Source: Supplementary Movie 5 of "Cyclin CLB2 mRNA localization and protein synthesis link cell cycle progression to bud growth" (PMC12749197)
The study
The authors image CLB2 mRNA and Clb2 protein in single Saccharomyces cerevisiae cells through the cell cycle, and ask whether where the mRNA sits in the cell matters for the protein, for division timing and for cell size. Clb2 is a B-type cyclin needed for progress through mitosis. She3 belongs to a complex known from earlier work to carry certain mRNAs, such as ASH1, into the bud.

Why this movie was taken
It shows the she3 deletion strain, one of a set filmed in the same way in wild type, she2 deletion and a CLB2 RNA-element mutant. Clb2 is tagged at its own gene with yeGFP (green). Cdc10, a bud neck protein, carries mCherry (magenta) and is used to time budding and division and to link mothers with daughters. Grey is brightfield. Single panel, widefield, live cells at 30 °C, one image every 5 min; the printed clock starts at 00:00 hrs and the movie lasts about 6 h. Scale bar 5 µm.

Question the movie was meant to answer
Without She3, where is Clb2 protein found in the cell, and how does its level change between budding and division?

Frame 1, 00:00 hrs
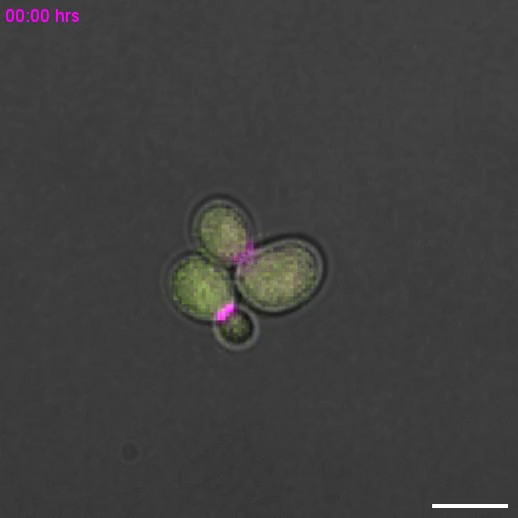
Budding yeast drives mitosis with Clb2, a cyclin that activates the kinase Cdk1. In normal cells, CLB2 transcription rises in G2/M, the protein concentrates mainly in the nucleus, and the APC/C ubiquitin ligase has it destroyed as cells leave mitosis. She3 links the RNA-binding protein She2 to the myosin Myo4, which carries mRNAs such as ASH1 along actin into the bud. Without She3 that transport should fail, so the movie asks whether Clb2 protein still reaches its usual place, and whether it rises and falls normally, when its message probably stays largely in the mother.

The cells here are at different cycle stages. One mother carries a small-to-medium bud, and Cdc10 forms a compact, bright septin band at their neck, so this pair is between budding and division. Its mother body holds somewhat more Clb2-yeGFP signal than the neighbours, probably early accumulation, but no sharply bounded nucleus stands out yet. The other two cells are nearly full-sized and share a fainter, broader Cdc10 zone, which suggests a pair at or just after cytokinesis, with the septins splitting and dispersing. Their weak, even signal fits low Clb2 after mitotic exit, though autofluorescence probably contributes much of it.

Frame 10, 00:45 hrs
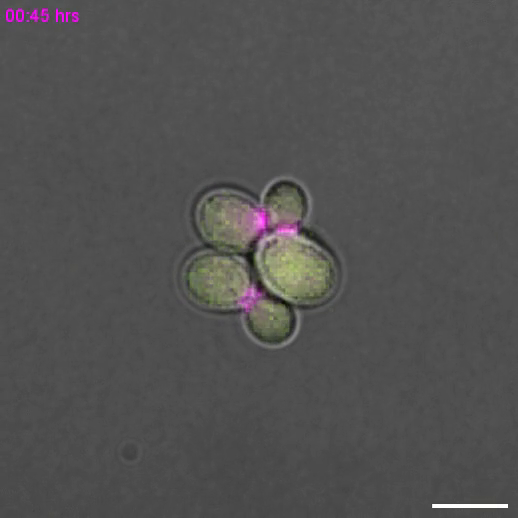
The budded she3Δ pair completes a full Clb2 pulse and leaves mitosis, so accumulation and destruction both still work without She3. Clb2-yeGFP climbs in the mother to a peak around 00:15–00:20, brightest in a central region that is probably the nucleus. A weaker, diffuse signal climbs in the growing bud over the same minutes, so the bud is not empty before division; it could be cytoplasmic Clb2 made in either compartment, helped by a thickening bud. At 00:25 the bud is at its brightest and the mother's patch has moved to its far end, as expected if anaphase has sent a nucleus to each, and both are fading by 00:30. By 00:40 both compartments are near background, probably through APC/C-driven destruction, and Cdc10 has changed from a tight band to a broader, fainter zone, consistent with septin splitting at cytokinesis.

The other pair's large cell has rebudded, supporting the earlier post-division reading. Its bud, seen clearly only at 00:45, is too big for five minutes' growth and probably grew out of focus first. Cdc10 marks its neck, and Clb2 is beginning to rise modestly in the mother. A second Cdc10 patch on the adjacent smaller cell is probably that cell's own new bud site.

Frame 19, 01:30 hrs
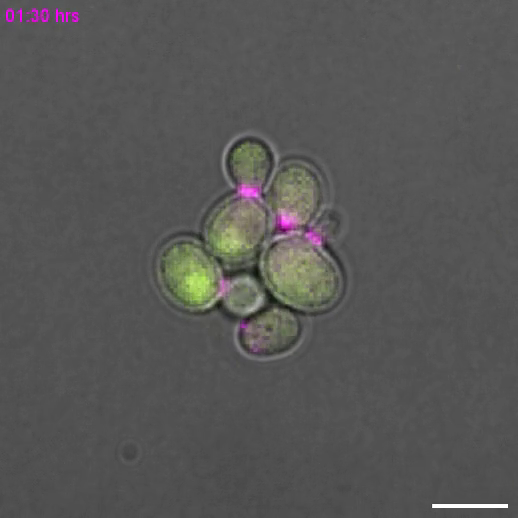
Clb2 still gathers in a nucleus-like region and falls at mitotic exit in successive she3Δ cycles, so neither step strictly requires She3. The large mother and its bud each hold a Clb2-yeGFP patch at 00:55, probably two segregating nuclei. The mother's has faded by 01:00 while the bud's is still bright, and by 01:05 both are low; Cdc10 then broadens, consistent with APC/C-driven destruction and cytokinesis. By 01:25 that mother has a tiny new bud, and its daughter carries a compact Cdc10 patch, probably a new bud site.

The adjacent cell's Cdc10 patch did mark a bud site: its bud is visible by 00:55–01:00. Clb2 peaks near the neck around 01:15 and spreads through the mother at 01:20. At 01:25 it forms a compact patch away from the neck while the bud brightens, suggesting anaphase about 30 min after budding, and both are fading at 01:30.

The mother that divided first has rebudded and now concentrates Clb2 near its neck. Its small daughter remains unbudded with low Clb2, as expected if it must grow longer in G1.

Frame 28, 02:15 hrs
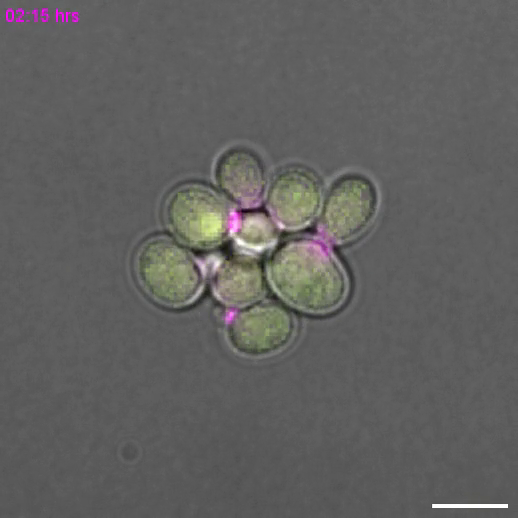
Without She3, both daughter nuclei still seem to receive Clb2 and then lose it. The first mother concentrates Clb2-yeGFP at its far end by 01:40 while its bud also brightens, as expected for anaphase. Most of that signal is gone by 01:45–01:50, a fall fast enough to suggest active destruction, and Cdc10 broadens and splits afterwards. The large mother repeats the order: a central peak at 01:45–01:50, a strong bud patch at 01:55, about 30 min after budding, then low Clb2 and a widened septin zone by 02:10. Nuclear segregation could explain the bud signal without bud-localised mRNA, though local translation isn't excluded.

The large mother's first daughter is a first-time mother, yet keeps the same pace. Its inward bud is visible by 01:40, its Clb2 gathers beside the neck by 02:00, and at 02:05 a patch lies just across the neck in the bud, no more than about 30 min after budding. At 02:10 Clb2 remains in this mother while its bud slips out of focus.

The adjacent cell's septins disperse by 01:45, supporting the anaphase reading. It assembles a new neck patch by 01:50 and has Clb2 beside it at 02:15. The first small daughter brightens its Cdc10 site only by about 02:05 and probably has a tiny bud at 02:15, consistent with a long, size-dependent G1.

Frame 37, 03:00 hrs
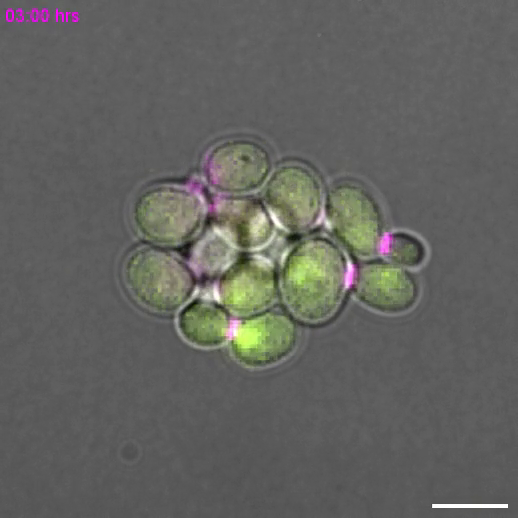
Clb2 still accumulates on the mother's side of the neck and becomes concentrated in the bud late, which again fits delivery with a dividing nucleus. The large mother refines a new Cdc10 site at 02:20 and buds by about 02:25. Its Clb2 gathers near the neck by 02:50 while the bud holds only weak, diffuse signal. At 02:55 a patch appears just inside the bud, and by 03:00 one patch lies deeper in the mother and another in the bud, suggesting anaphase about 30 min after budding. The adjacent cell shows Clb2 in both mother and bud by 02:30, loses it by 02:40, and its septins disperse by 03:00. The first mother's Clb2 peaks around 02:40–02:45 and is low by 03:00.

The first small daughter's bud is now unmistakable. Its Clb2 climbs from about 02:20 and is still concentrated near the neck at 03:00, about 45 min after the bud probably emerged, so this first-time mother is slower to reach anaphase than the large mother. The large mother's newest daughter assembles Cdc10 at its far pole and buds by 02:40, with Clb2 still low.

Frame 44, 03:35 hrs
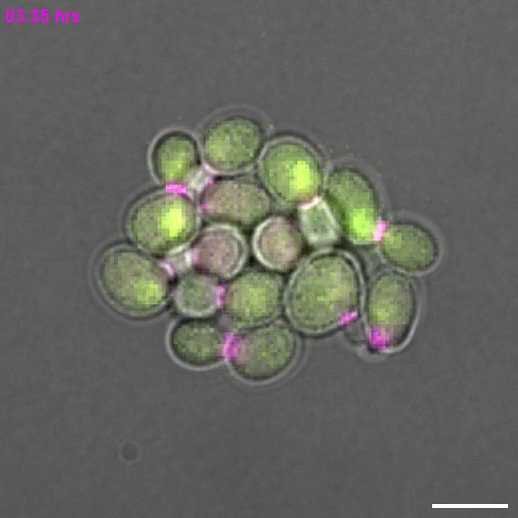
The first small daughter now gives clear support for Clb2 reaching the bud with a dividing nucleus. At 03:05–03:10 Clb2-yeGFP lies on both sides of its neck, as expected for a nucleus stretched through it. By 03:15 one patch lies in each compartment, both fade by 03:20–03:25, and only later does Cdc10 broaden. Its anaphase comes about 45–50 min after budding. The large mother's daughter that budded by 02:40 is slow too: Clb2 has sat beside its neck since about 03:05, and only at 03:35 does a first small patch appear just across the neck, nearly an hour after budding.

The adjacent cell is quicker. It buds by 03:10, concentrates Clb2 by 03:25, and at 03:35 has one patch in the mother and another in the bud, only 25–30 min after budding. The length of the budded phase therefore varies between cells of this strain.

The large mother itself loses Clb2 by 03:10, separates its septins, and has a new Cdc10 site by 03:30 and a tiny bud by 03:35. Its newest daughter, just separated, assembles a bright Cdc10 patch at almost the same time, so this daughter hardly lags. A central cell's Clb2 peaks near its neck around 03:20 and fades by 03:35; its bud is out of focus.

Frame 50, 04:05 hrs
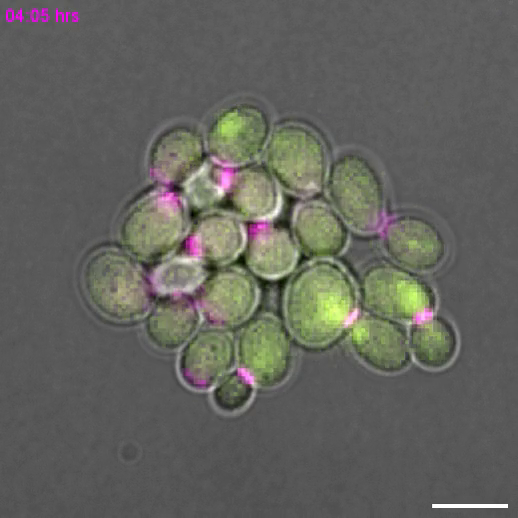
Clb2 again concentrates in buds only as mothers reach probable anaphase, even where the bud has been growing for half an hour. In the large mother, Clb2-yeGFP builds from 03:40 and shifts toward the neck by 04:00 while the bud holds only faint, diffuse signal; at 04:05 a patch appears just inside the bud, as expected for a nucleus entering it. The slow daughter that budded by 02:40 completes the same step: its bud fills at 03:40–03:45 as the mother's signal moves away from the neck, both are low by 04:00, and Cdc10 then spreads. The adjacent cell still has patches in mother and bud at 03:40 and loses both by 03:45.

The large mother's newest daughter buds at 03:40, only about five minutes after its mother. By 03:50–04:05 it too concentrates Clb2 beside its neck, with little in its bud, so it is on nearly the same schedule as its mother despite being a first-time mother.

The first mother keeps a compact patch, by 03:50 at its far end, until about 03:55, probably because it enters anaphase later; its bud is hidden. Several inner cells assemble bright Cdc10 patches with Clb2 low, probably new bud sites, and the first small daughter buds again by 03:50, while its own daughter does not.

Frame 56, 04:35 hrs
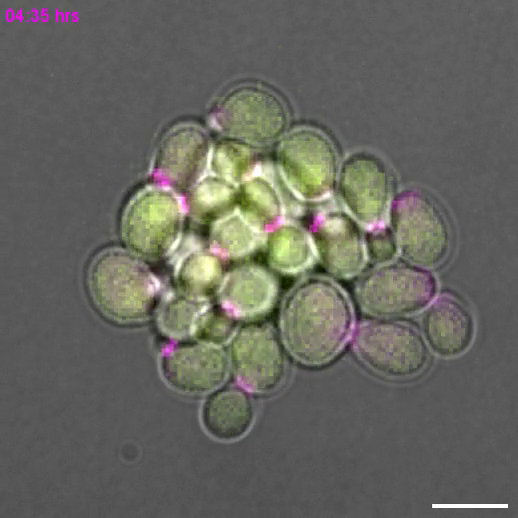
Clb2 can briefly outlast the mother's supply in a she3Δ bud, so a Clb2-rich bud need not require She3-carried message. In the large mother, Clb2-yeGFP lies on both sides of the neck at 04:10, as expected for a nucleus in anaphase, about 35 min after budding. By 04:15 the mother has dimmed to a diffuse signal while its bud holds a bright compact patch, still clear at 04:20 and gone by 04:25. Destruction may be slower in the bud, the nucleus may have shifted mostly into it, or the mother's nucleus may be out of focus. Cdc10 broadens only afterwards, by 04:35.

The large mother's daughter that budded at 03:40 divides alongside it. Clb2 lies away from the neck in this mother and in its bud at 04:10, is nearly gone by 04:15–04:20, and the septins then widen. Its budded phase is about 30 min, so a first-time mother can be as quick as an older one.

The lower cell that budded by 03:50 has Clb2 on both sides of its neck at 04:20, separate patches at 04:25, and little by 04:30, again about 30 min from budding to probable anaphase. The slow daughter that divided by 04:00 assembles a new Cdc10 site by 04:10 and buds by 04:30. Clb2 now climbs in several inner cells, though stacking blurs their buds.

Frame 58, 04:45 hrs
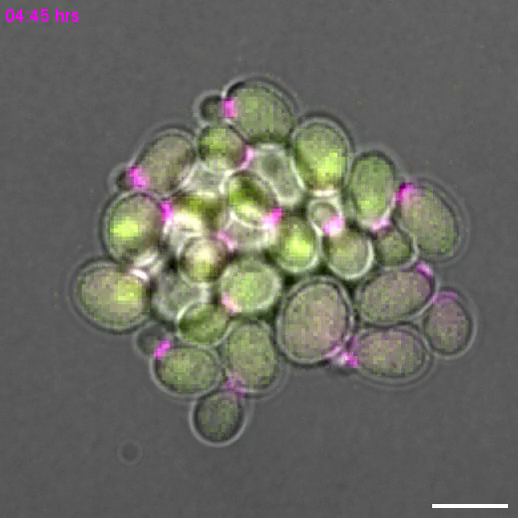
Clb2 in these she3Δ cells still builds up first on the mother's side, and one cell probably reaches anaphase. In the adjacent cell, now at the colony's edge, Clb2-yeGFP stretches toward the Cdc10-marked neck at 04:40, then condenses at the far end by 04:45, as expected for a nucleus elongating and separating. Its inner partner also shows signal, but stacked cells make the bud's share uncertain. The first mother, next to it, goes from low Clb2 to a neck-side patch within ten minutes. A larger cell in the upper cluster, which was already rich in Clb2, gains a little more. In a central lower pair, Clb2 is concentrated in the mother and the bud is brightening diffusely without a compact patch, so some Clb2 may be cytoplasmic there, or out of focus.

Other cells are starting the next cycle with Clb2 low. The topmost cell, the adjacent cell's recent daughter and the first small daughter's own daughter now show small buds beyond compact Cdc10. Cdc10 on a cell at the opposite edge tightens from a diffuse cap into a patch, probably a new bud site. The large mother and its daughter now have separate Cdc10 zones, and septins at the lowest pair's neck fade, both consistent with cytokinesis following Clb2 loss.

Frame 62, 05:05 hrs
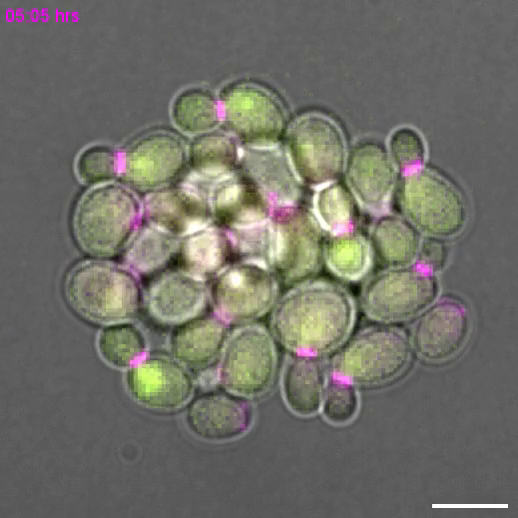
Several she3Δ cells complete mitosis while others restart the cycle, and the clearest pair again puts Clb2 in both compartments just before losing it. In the central lower pair, Clb2-yeGFP lies on both sides of the neck at 04:50, with a compact patch in the bud close to the septins. By 04:55 one patch lies away from the neck in the mother and another deeper in the bud, as expected for separated anaphase nuclei. Both fade by 05:00 and are low at 05:05 as Cdc10 broadens, fitting APC/C-driven destruction followed by septin splitting. The adjacent cell loses Clb2 by 04:55. The first mother, its neighbour, keeps a patch until about 05:00, so cells differ in when they exit.

The first small daughter's own daughter goes from a small bud to strong Clb2 within 20 min, while its bud gains only weak, diffuse signal. The topmost mother rises nearly as far, the adjacent cell's recent daughter more modestly. The large mother's bud, already sizeable at 05:00, probably grew out of focus. Its two newest daughters and a granddaughter, on the same side of the colony, also bud around 04:50–05:00, so here daughters start with their mother and the earlier new-site reading is supported.

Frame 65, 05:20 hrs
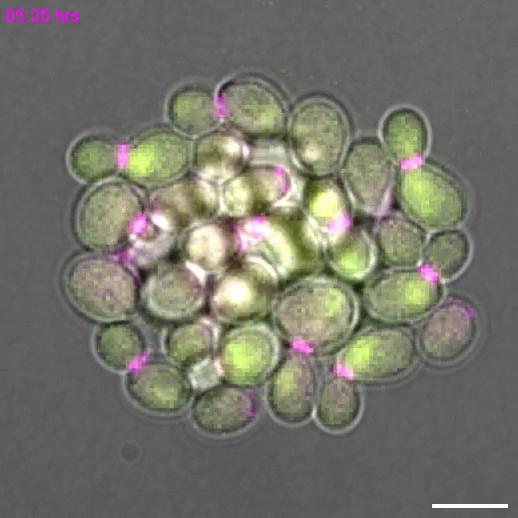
Three she3Δ mothers pass through probable anaphase and lose Clb2, again after filling both compartments. The large mother gathers Clb2-yeGFP near the neck at 05:10. At 05:15 its signal has drawn back as a patch appears in the bud, and by 05:20 only weak patches remain, at the mother's far end and in the bud, as expected for separated nuclei. The topmost bud starts to brighten beside the neck at 05:10, holds a compact patch at 05:15 while its mother is still bright, and both have faded by 05:20. The first small daughter's own daughter shows Clb2 across its neck at 05:10 and fades in both halves by 05:20; this first-time mother reaches anaphase about 30 min after its bud appeared. Cdc10 still marks these necks, so Clb2 loss probably precedes septin dispersal.

Mothers on the large mother's side are earlier in the cycle: Clb2 rises in them as their buds enlarge. The uppermost of their buds gains signal at 05:20 in a loose streak leading in from the neck, as an entering nucleus might give, though cytoplasmic Clb2 or local translation can't be excluded. The adjacent cell's recent daughter holds its neck-side patch throughout, so residence before anaphase varies. Two unbudded cells with faint polar Cdc10 keep Clb2 low, probably in G1.

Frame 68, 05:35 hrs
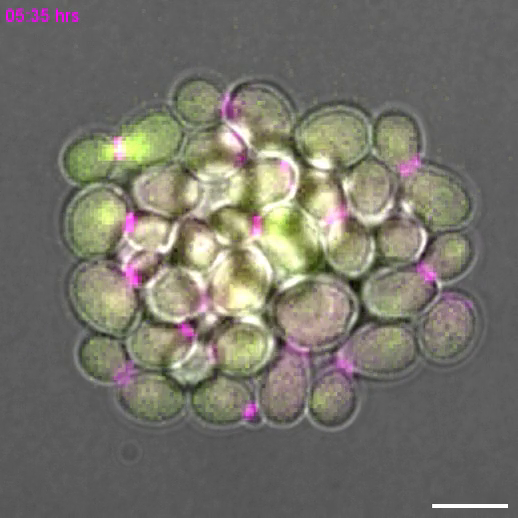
Three she3Δ pairs descended from the large mother reach probable anaphase almost together, and each loses Clb2 from both compartments within about ten minutes. The uppermost pair holds separate Clb2-yeGFP patches in mother and bud at 05:25, and both are low by 05:35. This makes its earlier streak of bud signal easier to explain by an arriving nucleus, without excluding local synthesis. In the two pairs below it, Clb2 first shows just inside the bud at 05:25 beside a bright neck-side mother patch. By 05:30 the mothers' patches have drawn back from the neck and weakened while the buds hold compact ones, and at 05:35 similar faint remnants lie in mother and bud. Here destruction looks nearly simultaneous, unlike the large mother at 04:15–04:20. All three budded around 04:50–04:55, so anaphase follows budding by about 30–35 min, although two of them are first-time mothers.

The adjacent cell's recent daughter keeps its neck-side patch until 05:30, then shows Clb2 on both sides of the neck at 05:35, probably a nucleus stretched through it, more than 50 min after budding. Septins disperse at the large mother's neck and spread at the topmost one, after Clb2 loss.

One of the two G1-like cells condenses its Cdc10 and starts a tiny bud; the other keeps a diffuse cap. Clb2 begins to rise in the adjacent cell itself.

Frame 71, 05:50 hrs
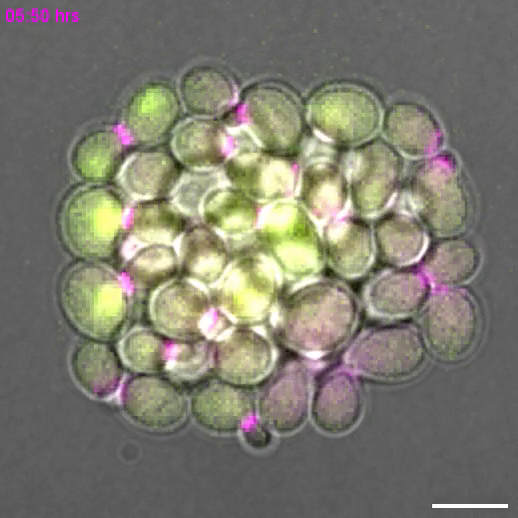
The upper-left she3Δ pair now shows nuclear delivery most clearly. Its mother's neck-side Clb2-yeGFP stretches away from the neck by 05:45, while a compact patch forms in the bud; by 05:50 one patch lies at the mother's far end and another well inside the bud. Probably one anaphase nucleus has elongated and separated, with Clb2 destruction still to come.

The two left-edge mothers build strong Clb2 within 15 min, concentrated beside their necks as expected for nuclei nearing division. The large upper-right mother rises more modestly. The central mother stays bright and its bud may be gaining signal, but stacking makes that uncertain.

In the right-side pairs, the last bud Clb2 is gone by 05:40, and septins reorganise afterwards: the uppermost pair's single zone becomes a separate Cdc10 patch on each cell by 05:50, as does the lower-left pair's, consistent with cytokinesis. The topmost mother condenses Cdc10 again, probably for a new bud. The tiny lower bud enlarges with Clb2 low.

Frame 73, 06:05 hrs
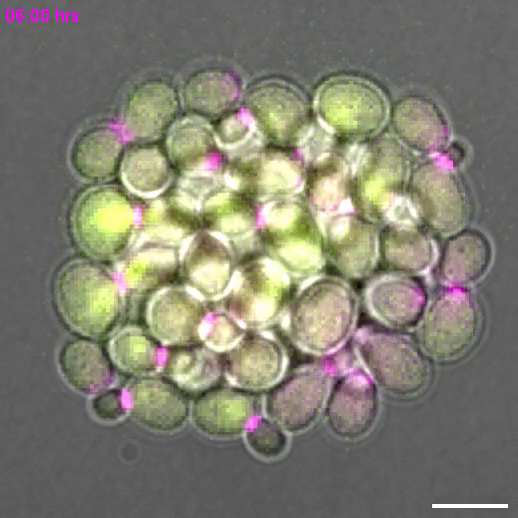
Clb2 destruction is quick in the upper-left she3Δ pair and acts on both compartments together. The separate mother and bud patches of Clb2-yeGFP lose much of their brightness between 05:50 and 05:55 and are gone by 06:00, as Cdc10 loosens at the neck, which favours APC/C-driven destruction in both halves. The lower left-edge mother probably enters anaphase: at 06:00 its patch has shrunk and a second one lies just across the neck. Its neighbour above, which rose alongside it, still holds strong Clb2 in the mother but also shows a small patch just across its neck, so it may be entering anaphase too, although inner cells are stacked there.

Recently divided pairs restart unequally. In the lower-left, uppermost-right and topmost pairs, one cell, probably the mother, buds by 05:55–06:00, while its partner keeps a polar Cdc10 cap and no bud, as expected for a longer daughter G1. Clb2 rises modestly in the bottom mother as its bud enlarges.

At the end, Clb2 still builds in mothers and becomes concentrated in buds near anaphase without She3; normal timing and amounts need measuring against wild type.

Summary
Budding yeast uses Clb2 to activate Cdk1 and drive mitosis, then destroys it so cells can divide. She3 normally helps carry certain mRNAs into the bud; these cells lack it, yet they complete repeated cycles, growing from two pairs into a crowded colony in 6 h. Each followed cycle runs in the same order. Cdc10 marks a site and a bud emerges. Clb2-yeGFP rises in the mother, gathers in a nucleus-like region, often near the neck, and becomes concentrated in the bud around probable anaphase. It then falls, usually within 5–10 min, as expected for APC/C-driven destruction, and Cdc10 spreads as cells divide. The first pulse peaks at 00:15–00:20 in the mother and is gone by 00:40. The large mother repeats the order with Clb2 in the bud at 00:55, 01:55, 02:55, 04:05 and 05:15; the upper-left pair separates two patches by 05:45–05:50 and clears them by 06:00. Most cells take about 25–35 min from visible bud to Clb2 across the neck. Cycles become increasingly unsynchronised, though the large mother and its daughters often stay close together.

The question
The movie answers this partly. Without She3, Clb2 still concentrates in a compact, probably nuclear region of the mother (02:50, 04:00), then appears in both compartments near anaphase (03:05–03:10, 04:10, 05:50). Before that the bud is dim but not empty: a weak, diffuse signal rises in several buds (00:05–00:20, 02:45–02:50), which could be cytoplasmic Clb2 or a thickening bud. The level is low at budding, climbs over roughly 15–30 min, peaks shortly before or around probable anaphase and drops before septins disperse (05:50–06:00). The wild-type movie of the same set shows this order too, with about 30–35 min from bud to Clb2 across the neck in two clear pairs, so no gross change in place or sequence is visible. However, no nuclear marker or CLB2 mRNA is shown, stacking hides many buds, and total amounts were not compared. Whether level, timing or cell size is subtly altered needs quantification in many cells.

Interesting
First-time mothers differed widely. At least five went from visible bud to Clb2 across the neck in about 25–35 min (02:05, 04:10, 05:10, 05:25), like older mothers, but three took about 45–60 min (03:05, 03:35, 05:35) with Clb2 waiting beside the neck. Small birth size, a Swe1-dependent delay or a misplaced spindle could explain the slow ones. A published model predicts a shorter budded phase in mothers when CLB2 mRNA is not bud-localised (PMC4429581). Confidence is moderate that the spread is real and low in its cause; measure birth size and a spindle marker in wild type, she3Δ and she3Δ swe1Δ lineages.

Clb2 sometimes outlasted the mother's signal in the bud (01:00, 04:15–04:20), but elsewhere both cleared together (05:35, 05:55). A wild-type bud does the same, so this is probably not due to losing She3. Destruction may differ between compartments, or one nucleus may be out of focus. Confidence is low; take z-stacks every minute with a histone marker, including in APC/C activator mutants.

Daughter lag was uneven. The first small daughter budded nearly an hour after its mother, and several late pairs rebudded unequally (05:55–06:00), but two of the large mother's daughters budded almost with her (03:35–03:40, 04:50–05:00). From other work, Ace2 and Ash1 make daughters demand a larger size for Start (PMC2756959), and She proteins are needed to localise Ash1 (PMC7641740), so size at birth and Ace2 may set what lag remains. Confidence is moderate in the observation and low in its cause; track Whi5 exit and birth size in she3Δ and she3Δ ace2Δ cells.

